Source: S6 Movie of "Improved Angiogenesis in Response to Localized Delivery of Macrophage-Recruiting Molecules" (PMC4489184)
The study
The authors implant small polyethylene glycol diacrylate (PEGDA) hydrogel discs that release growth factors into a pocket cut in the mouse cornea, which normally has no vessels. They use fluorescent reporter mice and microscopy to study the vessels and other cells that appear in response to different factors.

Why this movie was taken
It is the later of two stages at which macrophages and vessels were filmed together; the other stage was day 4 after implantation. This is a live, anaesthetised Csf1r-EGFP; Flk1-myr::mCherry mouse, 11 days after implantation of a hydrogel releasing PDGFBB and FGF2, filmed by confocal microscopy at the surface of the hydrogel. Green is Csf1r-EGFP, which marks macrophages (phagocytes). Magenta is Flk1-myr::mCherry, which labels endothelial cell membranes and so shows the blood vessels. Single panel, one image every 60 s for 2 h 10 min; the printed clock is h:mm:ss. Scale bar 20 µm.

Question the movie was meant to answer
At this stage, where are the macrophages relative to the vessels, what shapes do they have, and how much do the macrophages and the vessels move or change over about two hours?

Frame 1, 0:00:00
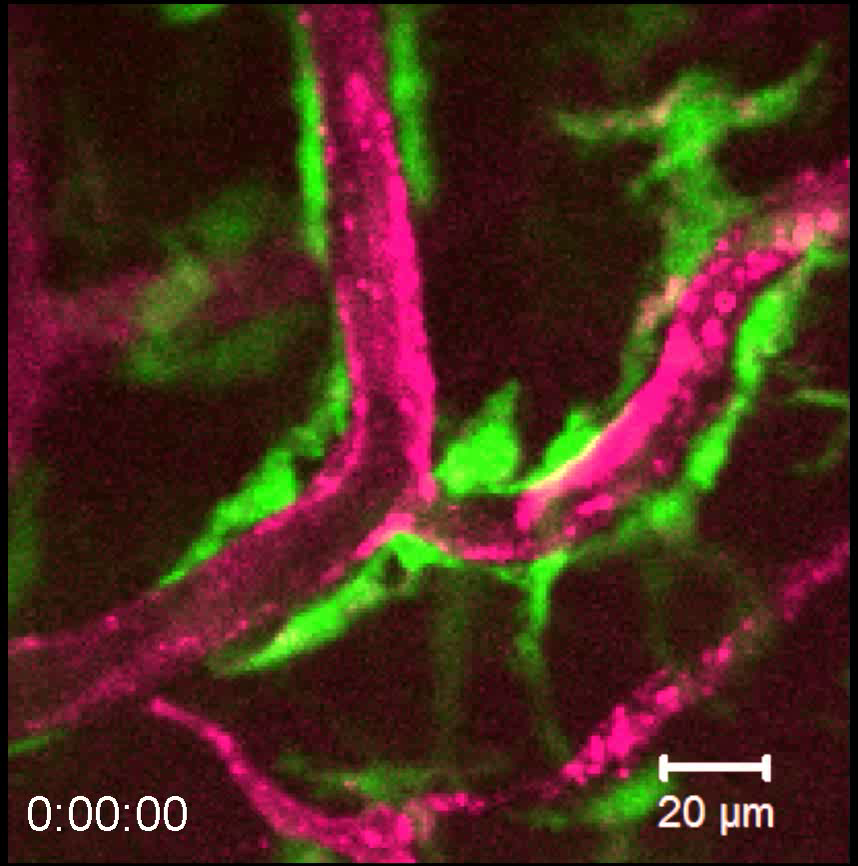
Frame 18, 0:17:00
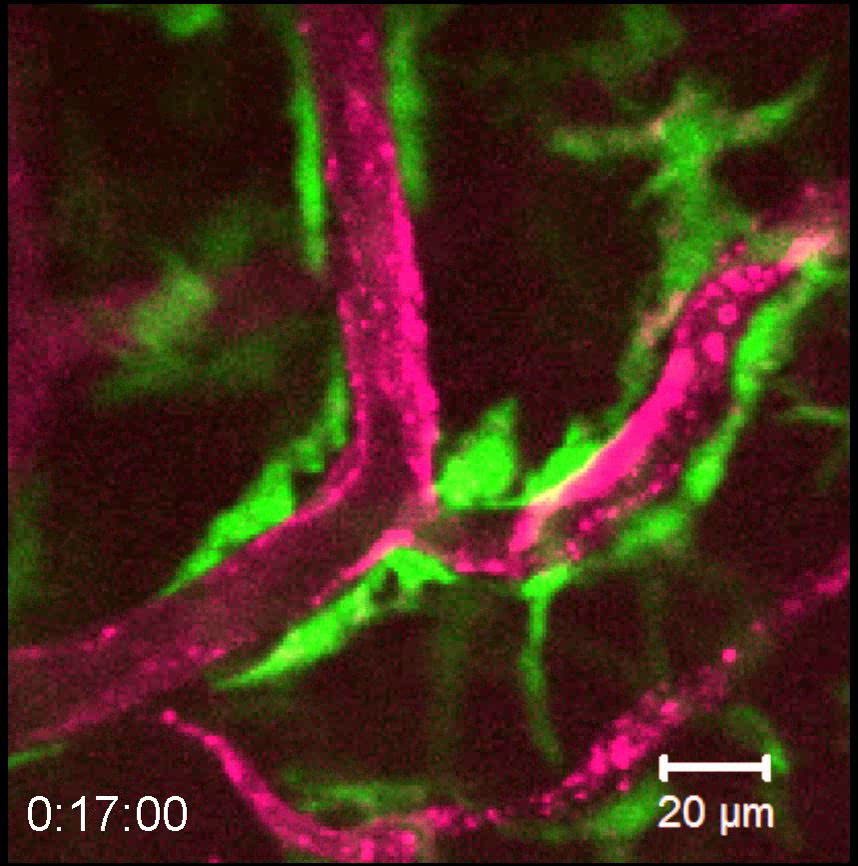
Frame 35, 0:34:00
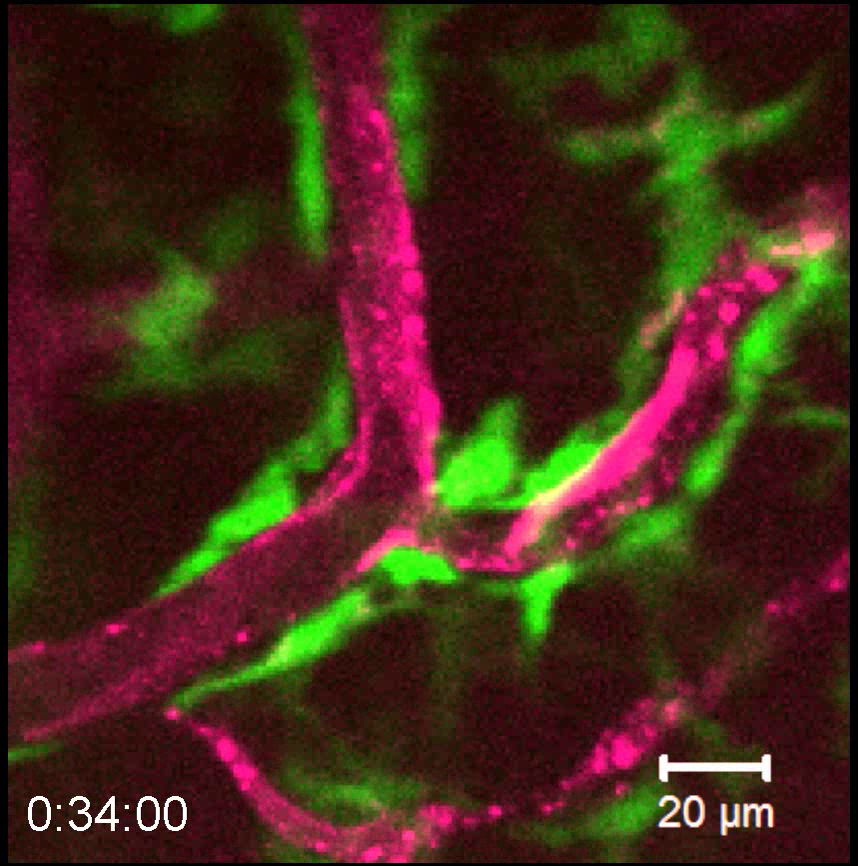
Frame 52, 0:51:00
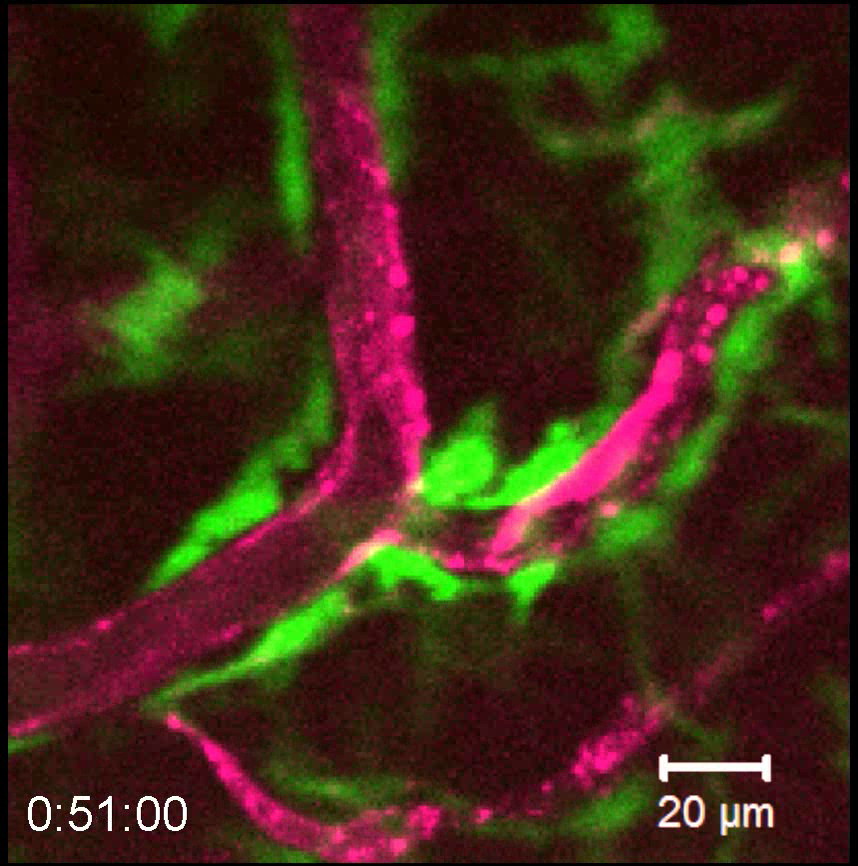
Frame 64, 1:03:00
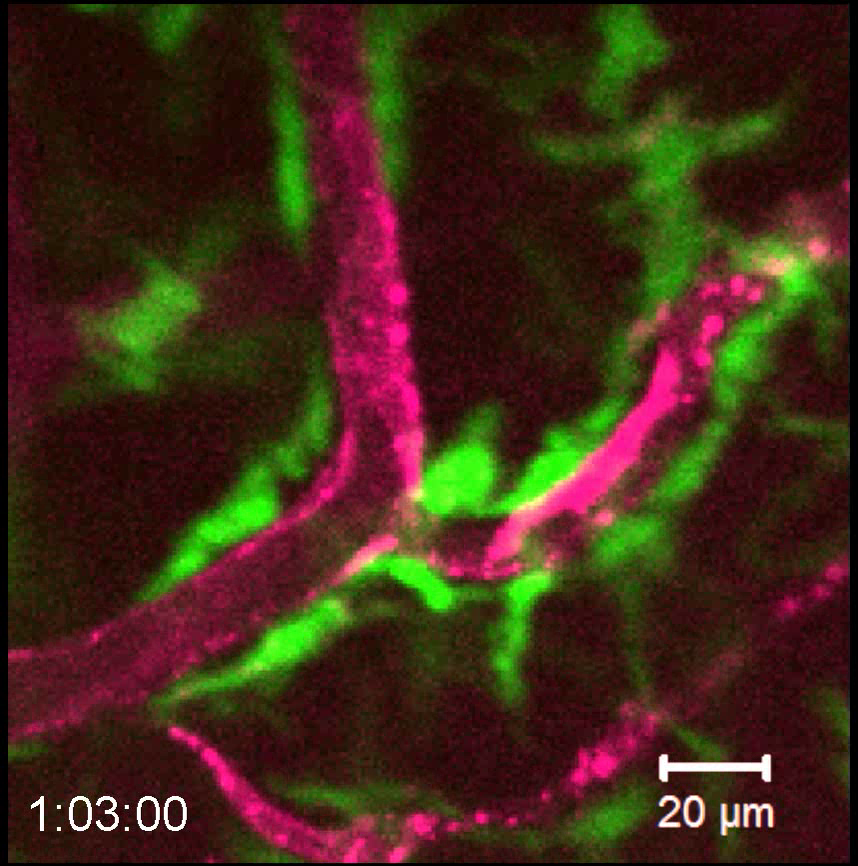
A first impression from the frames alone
A short stretch of branch wall looks lined by a thin macrophage process, with little or no Flk1-mCherry. In nearly every close-up, a thin straight Csf1r-EGFP line joins the bases of the two crook macrophages and borders the dark lumen directly. The opposite wall has clear Flk1-mCherry, but almost none is resolved on this side until the bright endothelial patch begins. The notes describe macrophages against the wall but not this apparent gap. Inference: a macrophage process could be covering or bridging a thin or open piece of endothelium at a branch point, or two macrophages could be linked across it. The cautious alternative is a dim (mosaic) or very thin endothelial cell masked by bright EGFP in one optical plane.

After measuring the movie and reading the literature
Macrophage strand beside a dim vessel edge
At one vessel junction in a mouse cornea, a thin macrophage strand runs along an edge where no vessel-cell label can be seen, but the strip beneath it is nearly as dark as tissue outside the vessel, so the strand more likely spans a notch outside the vessel, or covers a dim or tilted wall, than touches blood directly.

The deciding tests, a z-stack, a plasma tracer and a junction stain, cannot be run on this single-plane movie. It shows one site in one animal.

At the crook of the vessel junction two macrophages sit on the upper side of the smaller branch, and a thin green strand joins their bases. The first reader suggested that the strand borders the lumen where endothelium is missing or very thin.

The strand, and the lack of visible endothelial label at it, are real. The strand is present in 131/131 frames, and mCherry there passes 80 counts in none, with a mean of 64.5 against 207.6 at the opposite wall and 53.9 in a control strip. Bright EGFP alone does not explain this, because 3 of 3 other sampled walls with a macrophage alongside show mCherry near 250. Absence is not shown, however: an artificial wall of 15 counts would give the same reading.

The claim that the strand borders the lumen does not hold up. The strip beneath it reads 59.5, while main-vessel lumens read 83-92 and outside tissue 50. It is nearer the outside level in 130/131 frames. A wide lumen in S5 still reads 72-88, well above clean outside tissue. The vessel signal has a U-shaped upper edge below the strand, and a macrophage knob enters the strip late in the movie. My preferred inference is a strand spanning a shallow notch outside the vessel.

Evidence against that reading: the strip exceeds both outside samples in 126/131 frames, and the distance from strand to vessel signal shrinks from 5.3 to 1.7 um as the threshold is lowered. The haze fades gradually, and one very bright cell shapes part of the U. A dim or tilted continuous wall is therefore almost as likely. A true gap sealed by a macrophage remains possible but has no positive evidence. Cause and function are untested.

The effect repeated in 0 of 2 other movies: one S5 wall and one S4 crotch keep mCherry beside the macrophage. Both are day 4.

The source paper reports macrophages lining day-11 vessels and prints these frames in Fig 6b with the strand unmarked. Macrophages hugging repairing vessels (PMC6028026) and perfused macrophage channels (PMC5105153) are published. Nothing supported is left as new; the gap most likely reflects vessel geometry or the limits of one optical plane.

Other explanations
(1) Continuous endothelium that is dim (uneven reporter) or tilted out of plane here, with the macrophage on its outer face: about 0.43. For: a wall of up to 15 counts could be present unseen; mCherry varies strongly and the bright patch ends abruptly; haze fades smoothly toward the line; the S5 wall beside a macrophage is faint in some frames; compression darkens red beside bright green. Against: no wall peak after averaging 131 frames; strip haze is lower than in the lumen of either vessel.
(2) Macrophage forms or plugs a piece of wall exposed to the lumen: about 0.04. For: no mCherry resolved at the line in 131/131 frames. Against: the strip is not shown to be lumen; no tracer or junction marker.
(3) EGFP masking, bleed-through or display saturation alone: about 0.03. Against: 3 of 3 other macrophage-lined walls show peaks near 250; red inside the saturated macrophage body stays at 58-70.

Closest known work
PMC4489184 (source, opened): same site; macrophages lining day-11 vessels, no gap described. Nearest outside paper: PMC6028026 (passages opened): macrophages occupy the gap between damaged vessel ends and hug repairing vessels; same close contact, but at wounds with an actual gap. PMC5105153 (passages opened): dye-perfused macrophage-lined channels in Matrigel plugs and tumours; would be the precedent for a macrophage wall, but perfusion was tested there and not here. PMC6045577 (passages opened): live mouse cornea vessels and pericytes; no such finding in the passages read. PMC11303510 (abstract only): mixed-marker vessels in fish fin. After these, nothing supported remains as new, only an untested possibility at one site.

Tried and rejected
EGFP masking alone: rejected, 3 of 3 other walls bright. Green bleed into red: small. Single-frame noise: averaged over 131 registered frames. Drift: result holds in six time blocks. Fixed 3-5 um notch depth: narrowed, since it ranges from 1.7 to 5.3 um with threshold. "No endothelium": rejected as a claim, since a 15-count wall would be missed. Temporal-noise map: gave no usable sign of flow. Late knob as proof of entry into the lumen: rejected, the strip is not shown to be lumen. Searches for a macrophage patch in an intact wall: none found.

